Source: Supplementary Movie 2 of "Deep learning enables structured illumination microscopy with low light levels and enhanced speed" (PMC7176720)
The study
SIM computes one super-resolution image from several raw images taken under patterned light. The authors train neural networks to do this reconstruction and test them on several cell structures, with fewer raw images or with less light.

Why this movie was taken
It is the low-light, live-cell test on microtubules. COS-7 cells express EMTB-3xmCherry, a fluorescent microtubule-associated protein, excited at 561 nm (1% laser, 5 ms exposure). The single channel is shown in false colour, dark purple to pale yellow with increasing intensity. Four panels show the same field: top left, average of the 15 raw images; top right, conventional SIM reconstruction (Low-light SIM); bottom left, output of a single network (U-Net-SIM15); bottom right, output of two chained networks (scU-Nets). The networks were trained on small cropped patches of fixed-cell images. There are 93 frames; the clock runs from 00:00:00 to 00:23:00, most likely 23 min, about 15 s per frame (clock format not stated). Scale bar 1 µm.

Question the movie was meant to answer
What do the microtubules do over time, and how does their appearance compare among the four panels?

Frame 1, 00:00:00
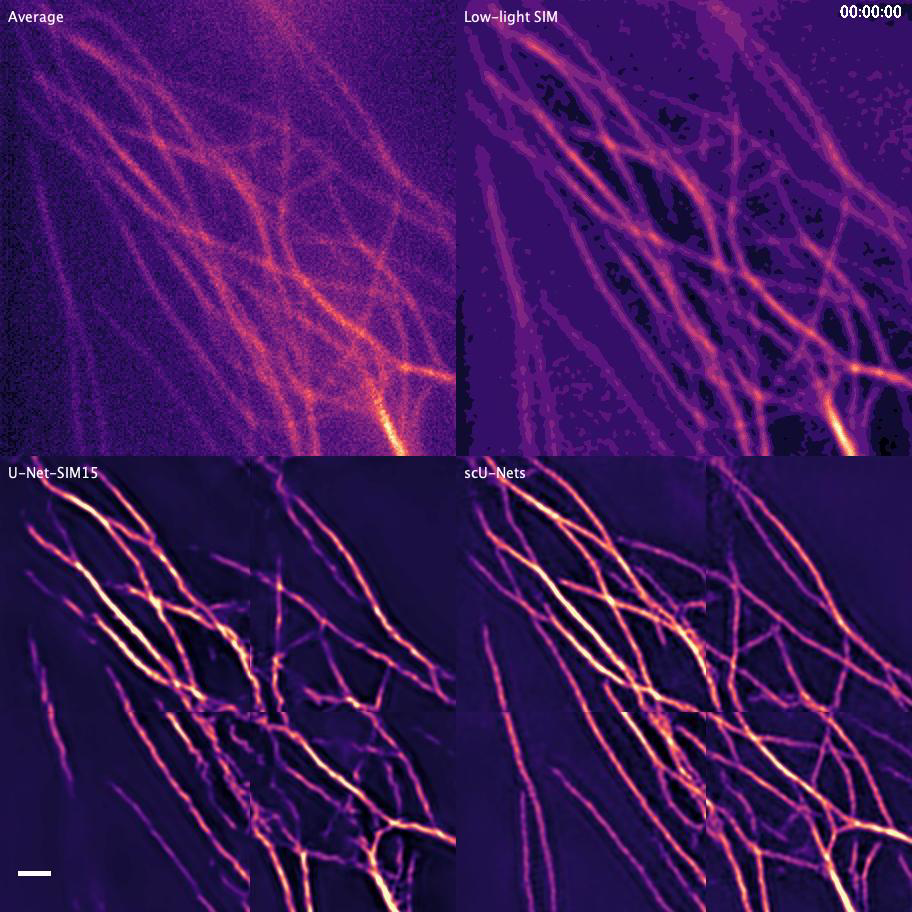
This COS-7 cell is probably in interphase, with a microtubule array spread through a thin region of cytoplasm about 14 µm across. Microtubules are hollow αβ-tubulin polymers about 25 nm wide. From work in many cells, their plus ends alternate between growth and shrinkage while kinesin and dynein haul cargo along them, and motor and actin forces bend and slide them. EMTB, the microtubule-binding domain of ensconsin (MAP7), binds along the lattice, so EMTB-3xmCherry reports whole polymers, not growing tips specifically. The movie asks how this network rearranges over 23 minutes, and whether dim light still lets individual filaments be followed.

At the start the array is dense and aligned: most microtubules run along one shared diagonal, gently curved, with others crossing obliquely. The brightest stretch, at the lower right, is probably several microtubules bundled together, since EMTB signal adds up where polymers overlap. Haze in the average probably combines unbound EMTB with out-of-focus microtubules. The isolated pair at the left runs continuously in low-light SIM and scU-Nets but is partly lost in U-Net-SIM15, so that gap is not depolymerisation. Breaks along the straight mid-panel seams in both network outputs likewise reflect tiling, not microtubule ends. Polarity and dynamics cannot be read from one frame.

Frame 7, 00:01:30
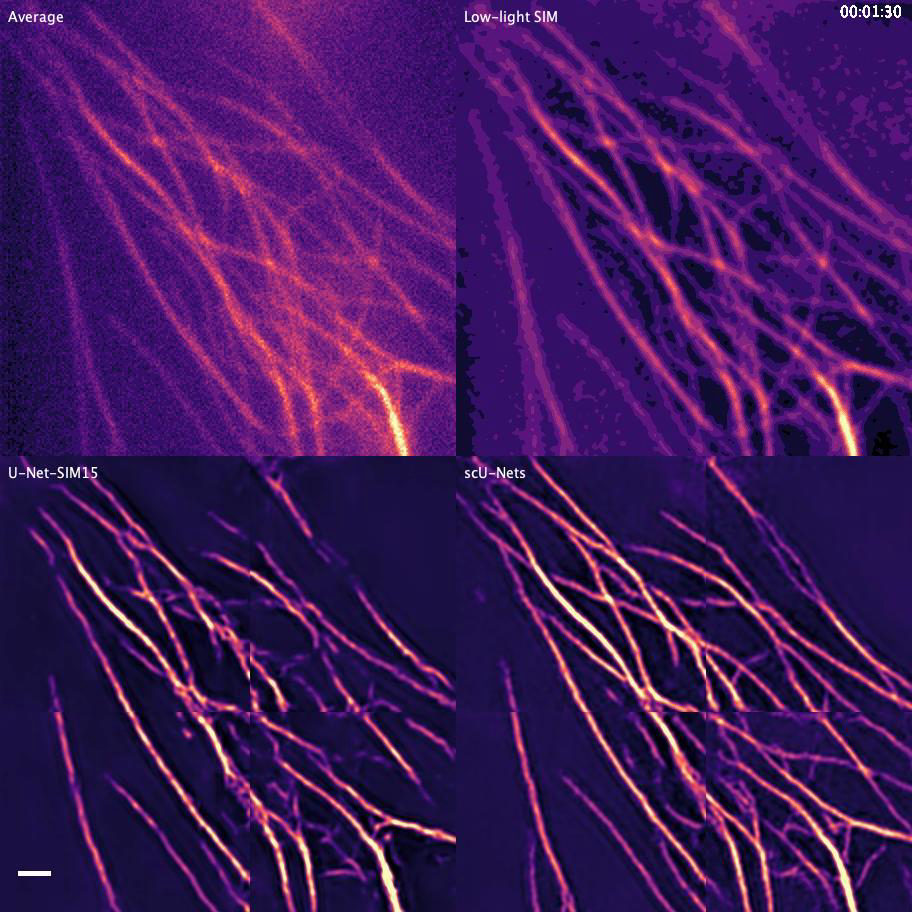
The array keeps its diagonal alignment, while individual microtubules shift, disappear and appear. In the upper right, two microtubules lying across the main axis are lost piecemeal: the upright one with a side branch loses its upper part first, and a short oblique one fades later. Low-light SIM also loses most of both, so this is not just a network dropout. Depolymerisation is likely, but uninterrupted shrinkage in other cells often exceeds 10 µm/min and could remove such lengths in a frame or two; pauses, sliding or movement out of focus may contribute.

Nearby, another diagonal microtubule becomes distinct toward the end, in the average too, by growth or by sliding into the focal plane. The isolated left-hand pair shifts sideways by several tenths of a micrometre, and the bright bundle goes from straight to bowed. Growth alone cannot move an existing lattice sideways, so motors, actin flow or cytoplasmic forces are probably bending and pushing these polymers.

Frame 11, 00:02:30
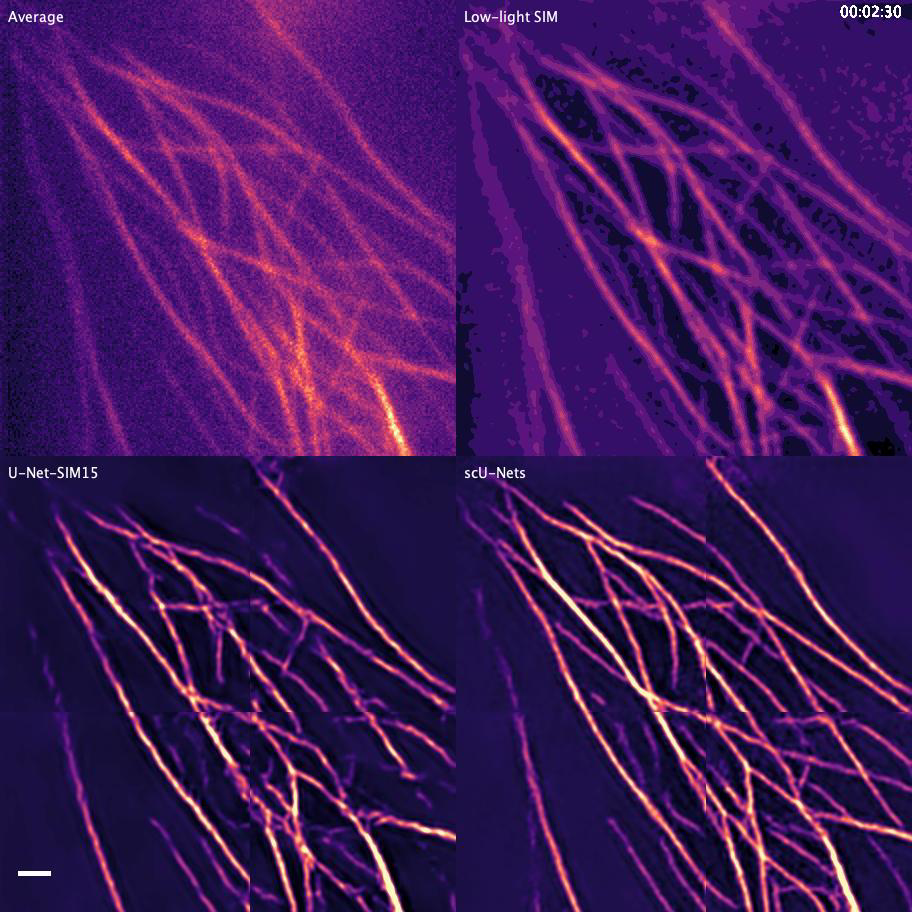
The array now shows microtubule ends moving lengthwise as well as sideways. The isolated oblique microtubule at the lower left loses about 2 µm from its upper-left end, along its own track and in all four panels, mostly within 30 s. Another upper-left end, in the dense group, withdraws roughly 1.5 µm over the minute. Both move more slowly than the rapid plus-end shrinkage common in cells, so interrupted depolymerisation, minus-end loss or lengthwise sliding by motors could explain them. In the centre, a free tip advances about 0.7 µm and then stalls, consistent with brief growth and a pause, or with sliding.

Sideways forces continue: the bowed bundle straightens again, as an elastic polymer would when its load eases, while two neighbouring microtubules converge into a brighter crossing. In scU-Nets, two strands at the upper right close into one, suggesting zippering, but low-light SIM does not clearly separate them; one filament coming into focus could look similar.

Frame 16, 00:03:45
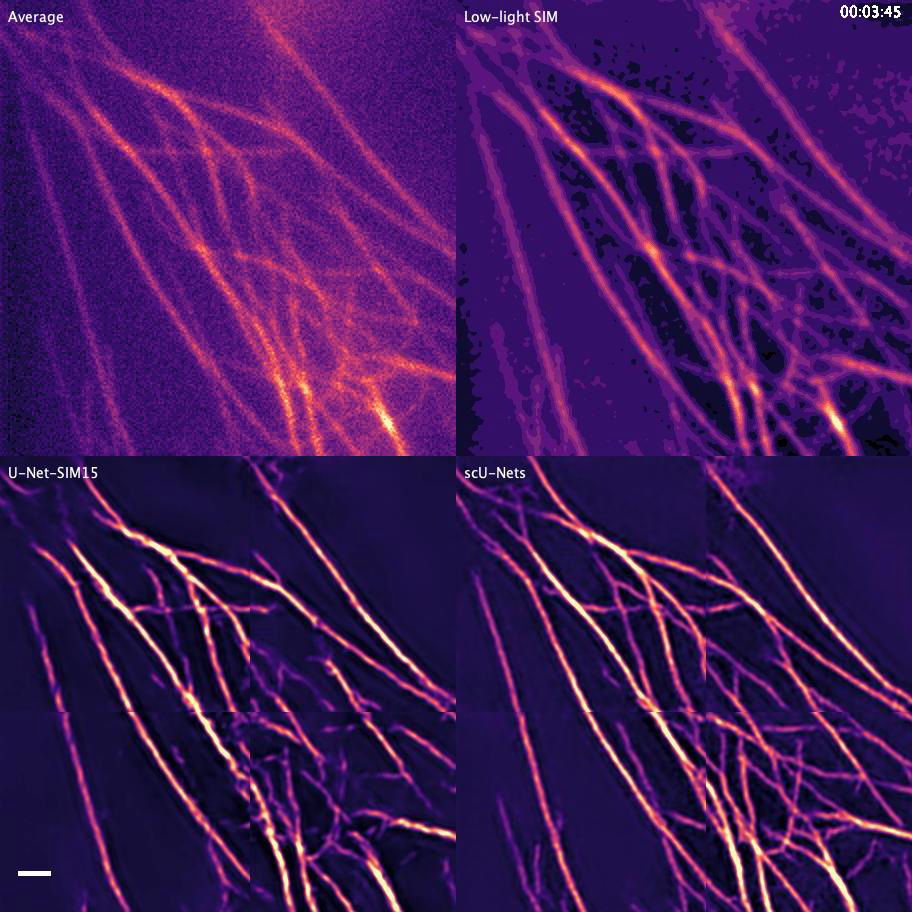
The array tightens along its long axis, with lateral convergence and lengthwise change at once. At the upper left, two closely spaced microtubules draw together into one brighter strand that still forks downstream, in the average too. This looks like partial zippering by crosslinkers or by sideways forces; overlap in depth is possible. From about 03:00 an end extends beyond this junction, along the path where one had just withdrawn, and reaches the field edge by 03:30. Rescue followed by plus-end growth would fit, but sliding or rising into focus cannot be excluded.

Elsewhere polymer is lost. The upper-right diagonal that had recently become distinct shortens step by step from its upper-left end, by about 3 µm in 75 s, in low-light SIM too; that steady retreat along its own path favours depolymerisation. The isolated oblique microtubule at the lower left is now gone in all panels, most simply by further depolymerisation. The bright lower-right bundle shortens to a compact stretch, with curved, probably loaded microtubules beside it.

The left-hand pair narrows to a sharper main strand, now continuous in U-Net-SIM15 except near the seam, supporting the earlier view that its gaps were reconstruction dropouts.

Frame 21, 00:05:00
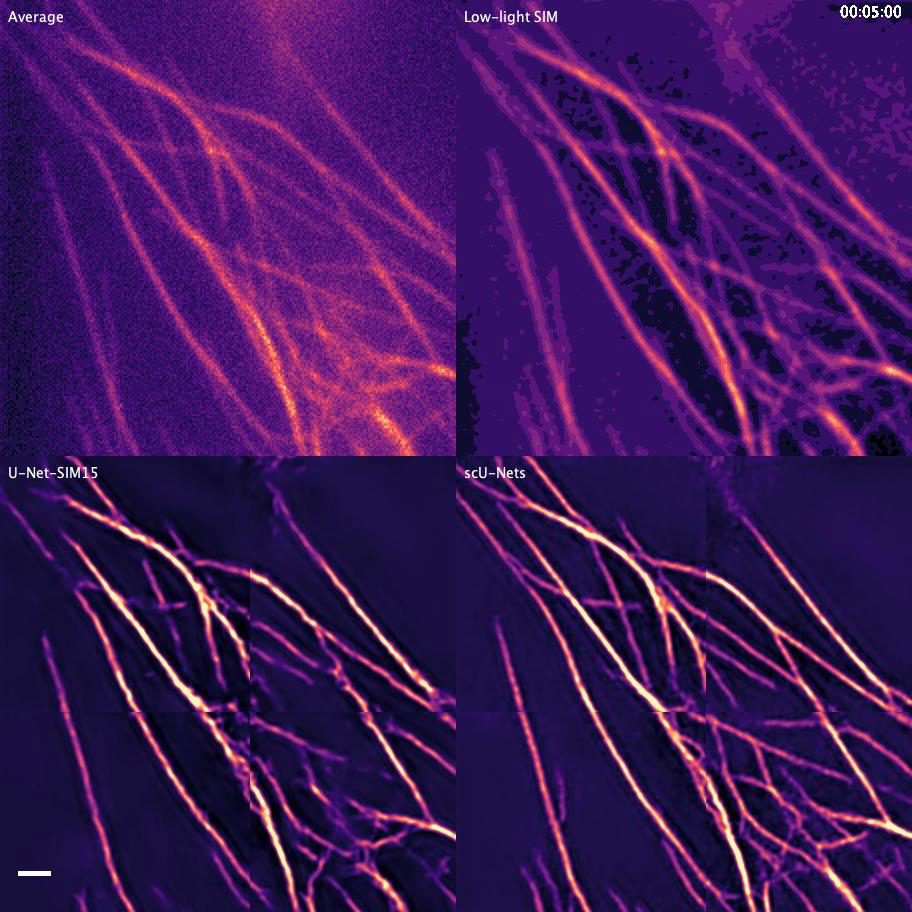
The array is regrouping into fewer, brighter tracks while individual ends move in opposite directions. In the lower centre, two steep, closely spaced strands draw together within about 30 s, and one smooth bright strand dominates by 05:00, in the average too. Crosslinking or sideways forces could produce this, though loss of one neighbour may contribute. The bright lower-right bundle dims and broadens, probably because its overlapping polymers separate or leave focus.

To the right, the diagonal microtubule brightens over its lowest 1–1.5 µm, where it meets the bright strand near the edge. A thin polymer already spanned that stretch, so a second one has probably grown or slid along it. At the upper left, the crosswise microtubule loses at least 1 µm from its right-hand end by 04:30, and scU-Nets trace it some 3 µm shorter by 05:00; crossing strands hide part of this retreat.

The isolated left-hand microtubule withdraws its upper end by about 1.5 µm along its own track in all panels, favouring depolymerisation or lengthwise sliding over network dropout. The long right-hand microtubule also loses its sharp upper stretch from about 04:30, but blur persists there in low-light SIM, so it may have tilted out of focus rather than shortened.

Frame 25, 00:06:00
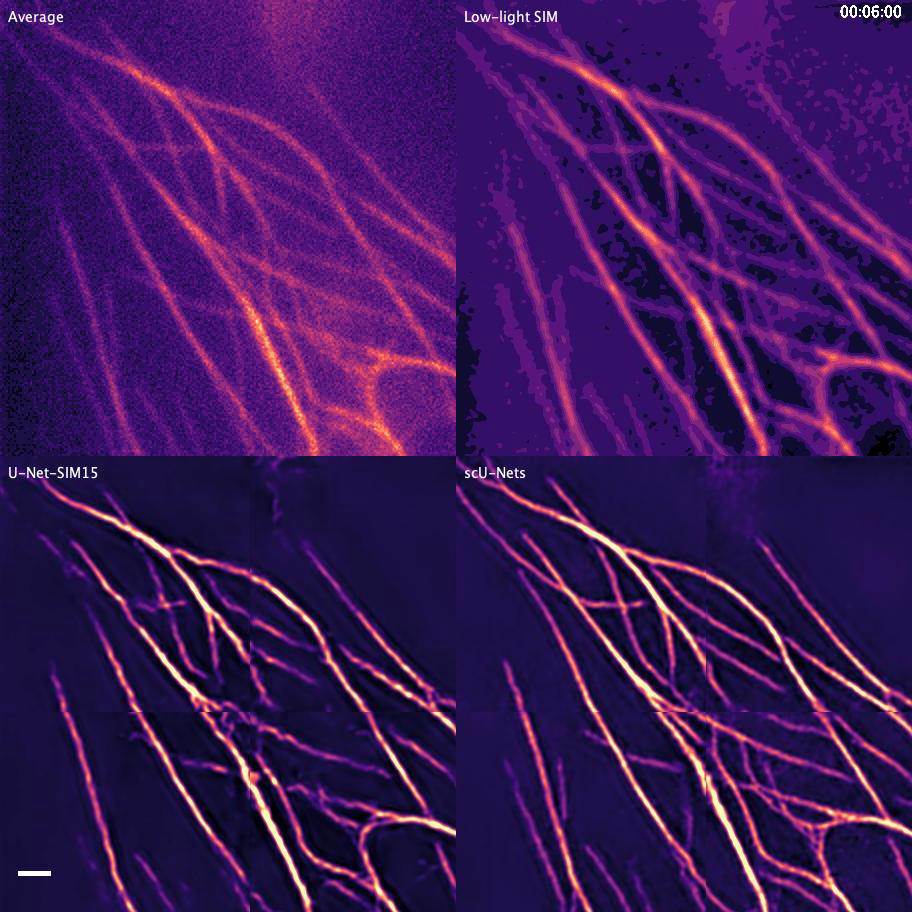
The lower-right microtubules are now strongly bent. The bright bundle there thins as its upper end connects to the transverse strand, first at a sharp kink (05:30), then through a smooth hook under 1 µm in radius that the average also resolves. Purified microtubules stay nearly straight over such distances, so motors or actin flow probably force this bend, unless the hook is several overlapping filaments.

Nearer the centre, a thin microtubule emerges to the left of the central track by 05:30, barely changes by 05:45, then extends roughly 2 µm further and crosses the neighbouring track by 06:00. This resembles fast plus-end growth with a pause; sliding or entry into focus remains possible.

The isolated left-hand microtubule loses about another micrometre of sharp length, while a new neighbour on its outer side advances some 2–3 µm in the opposite direction, in low-light SIM too. Opposite changes in two adjacent polymers argue for growth and shrinkage rather than a shared change of focus. At the upper left, one end withdraws from the field edge and another, nearer the centre, falls back about 1 µm. The long right-hand microtubule now fades at its upper end in low-light SIM too, making true shortening more plausible.

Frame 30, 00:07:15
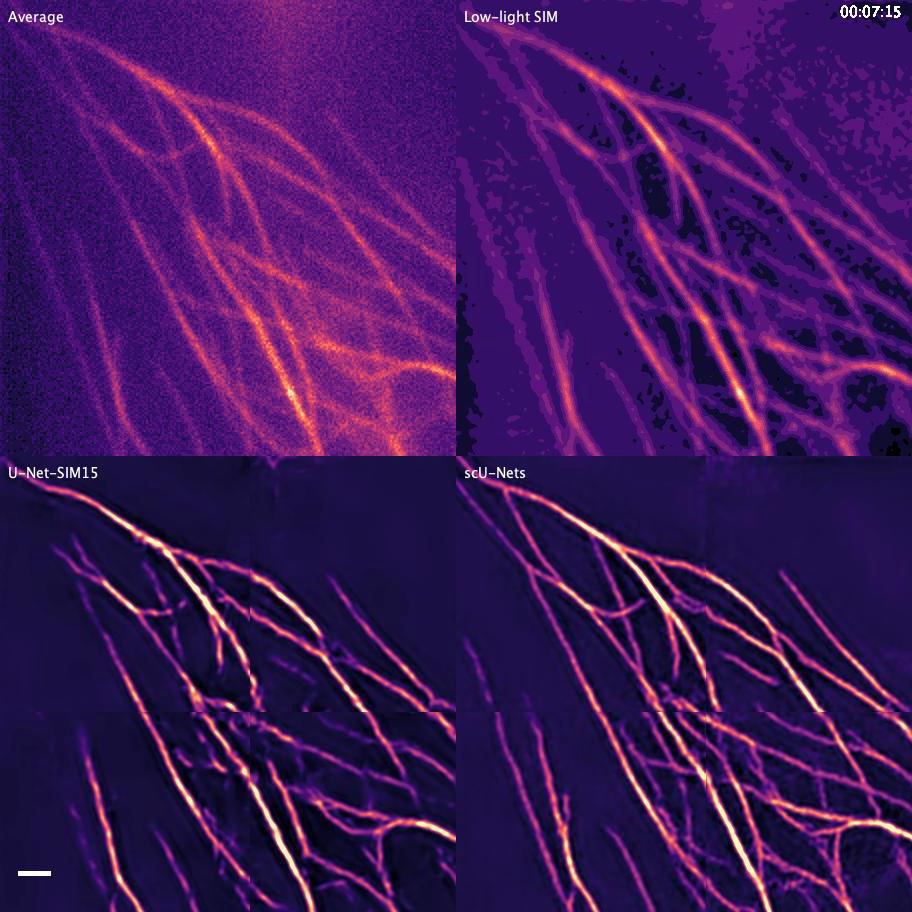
The array loosens while individual ends keep turning over. The sharp hook at the lower right dims and shifts, leaving the transverse strand running more smoothly past it. Load may have eased, or overlapping polymers separated, so this does not prove that one bent microtubule sprang straight. Forces instead act at the upper left, where the short crosswise microtubule bows into a U over the last 30–45 s, also in the average. The diagonal strand below this junction dims, probably through loss or departure of one overlapping polymer.

Just above, a free end keeps retreating until 06:30, then reverses and gains about 2.3 µm in 45 s to meet the bright upper strand. That turnaround along one path looks like rescue followed by plus-end growth, at about 3 µm/min.

The long right-hand microtubule loses another micrometre gradually, strengthening the case for true shortening. The isolated left-hand microtubule loses 1–2 µm from its upper end, while its outer neighbour advances almost 4 µm, also near 3 µm/min. The average and low-light SIM follow that tip frame by frame, so growth explains it better than entry into focus, though its blur shows it lies off the sharpest plane.

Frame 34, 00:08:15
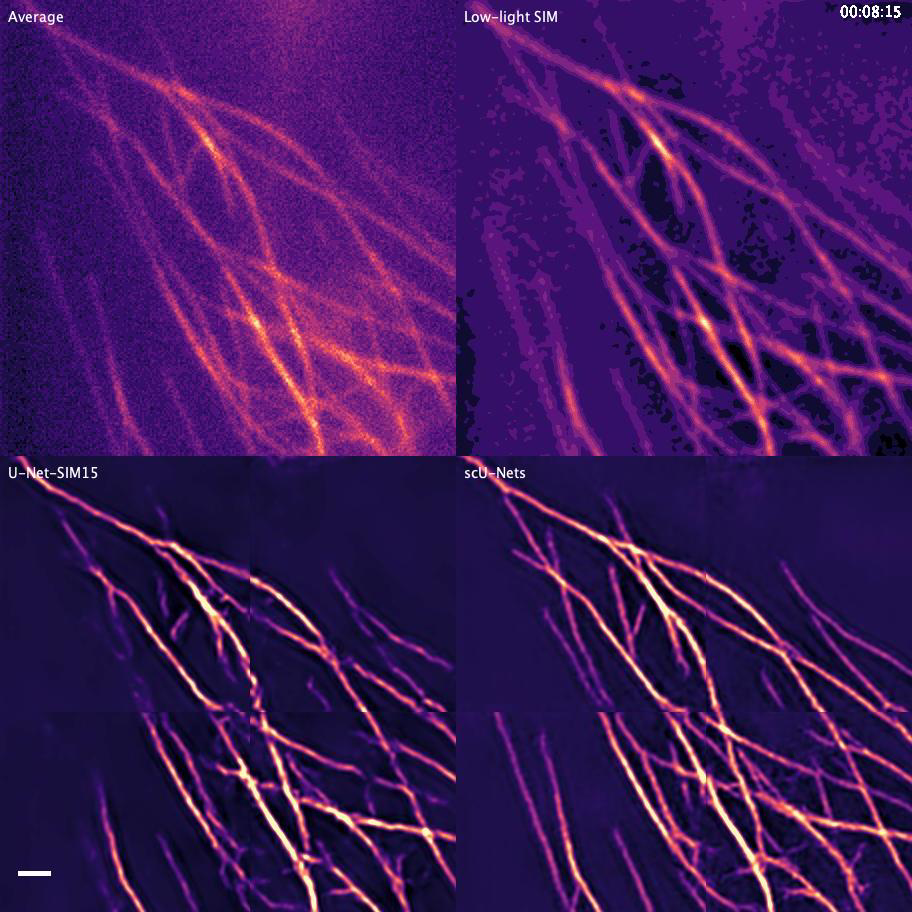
The array releases several bends while polymers leave shared tracks. At the upper left, the U opens by 07:30; by 07:45 its outer arm continues smoothly down the diagonal toward the central track, leaving a short stub. Detachment of the bent arm, or loss of one of two overlapping microtubules, would fit. The arched transverse strand at the lower right also becomes nearly straight, and its left end crosses the bright central track, so it may have slid as load eased.

The bright upper strand dims upstream of its fork by 07:45. By 08:00 a thin end projects some 1–2 µm beyond the fork, in line with the steep branch and visible in all panels by 08:15. One microtubule probably peeled out of the shared track and straightened, though retreat followed by regrowth is possible.

The long right-hand microtubule gains a diverging neighbour, through splaying or entry into focus. The long left track splits into two dimmer parallel strands in scU-Nets; low-light SIM blurs them into one broad band and U-Net-SIM15 loses them, so polymer remains there. On the outer left, the microtubule that had just grown now falls back by 1.5–2 µm, also in low-light SIM and the average, probably after catastrophe, the switch from growth to shrinkage.

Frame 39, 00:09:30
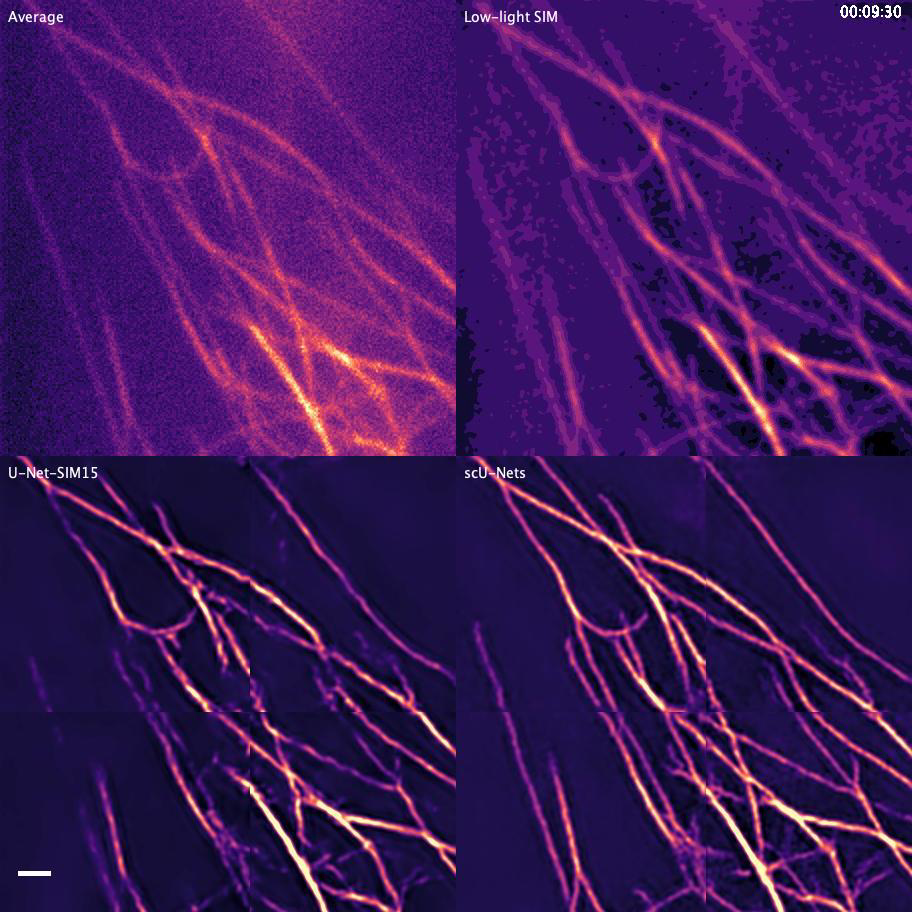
The array now gains polymer toward its upper edge while another sharp bend forms. The long right-hand microtubule extends its upper end by about 4 µm, quickly at first, stalling from 09:00 to 09:15 and reaching the field edge by 09:30. That pace fits plus-end growth with a pause, and if this is the polymer that had been retreating, it was rescued. Return into focus would instead weaken the earlier case for shortening. A second strand spans from the fork to the field edge by 09:00, through growth, sliding or refocusing. The outer left-hand microtubule also regrows by 2–3 µm while its inner neighbour is still shrinking at 09:15, so the two turn over independently.

At the upper left, the diagonal track parts by 09:00: its upper stretch curves through a cup roughly 1 µm in radius, also in the average, while its lower stretch keeps a separate curved end. This supports the earlier idea of overlapping polymers exchanging partners, with motors or flow probably bending one, though breakage cannot be excluded.

The bright central bundle loses its upward continuation, leaving a blunt end, and the short lower-left microtubule disappears, so loss continues alongside these gains.

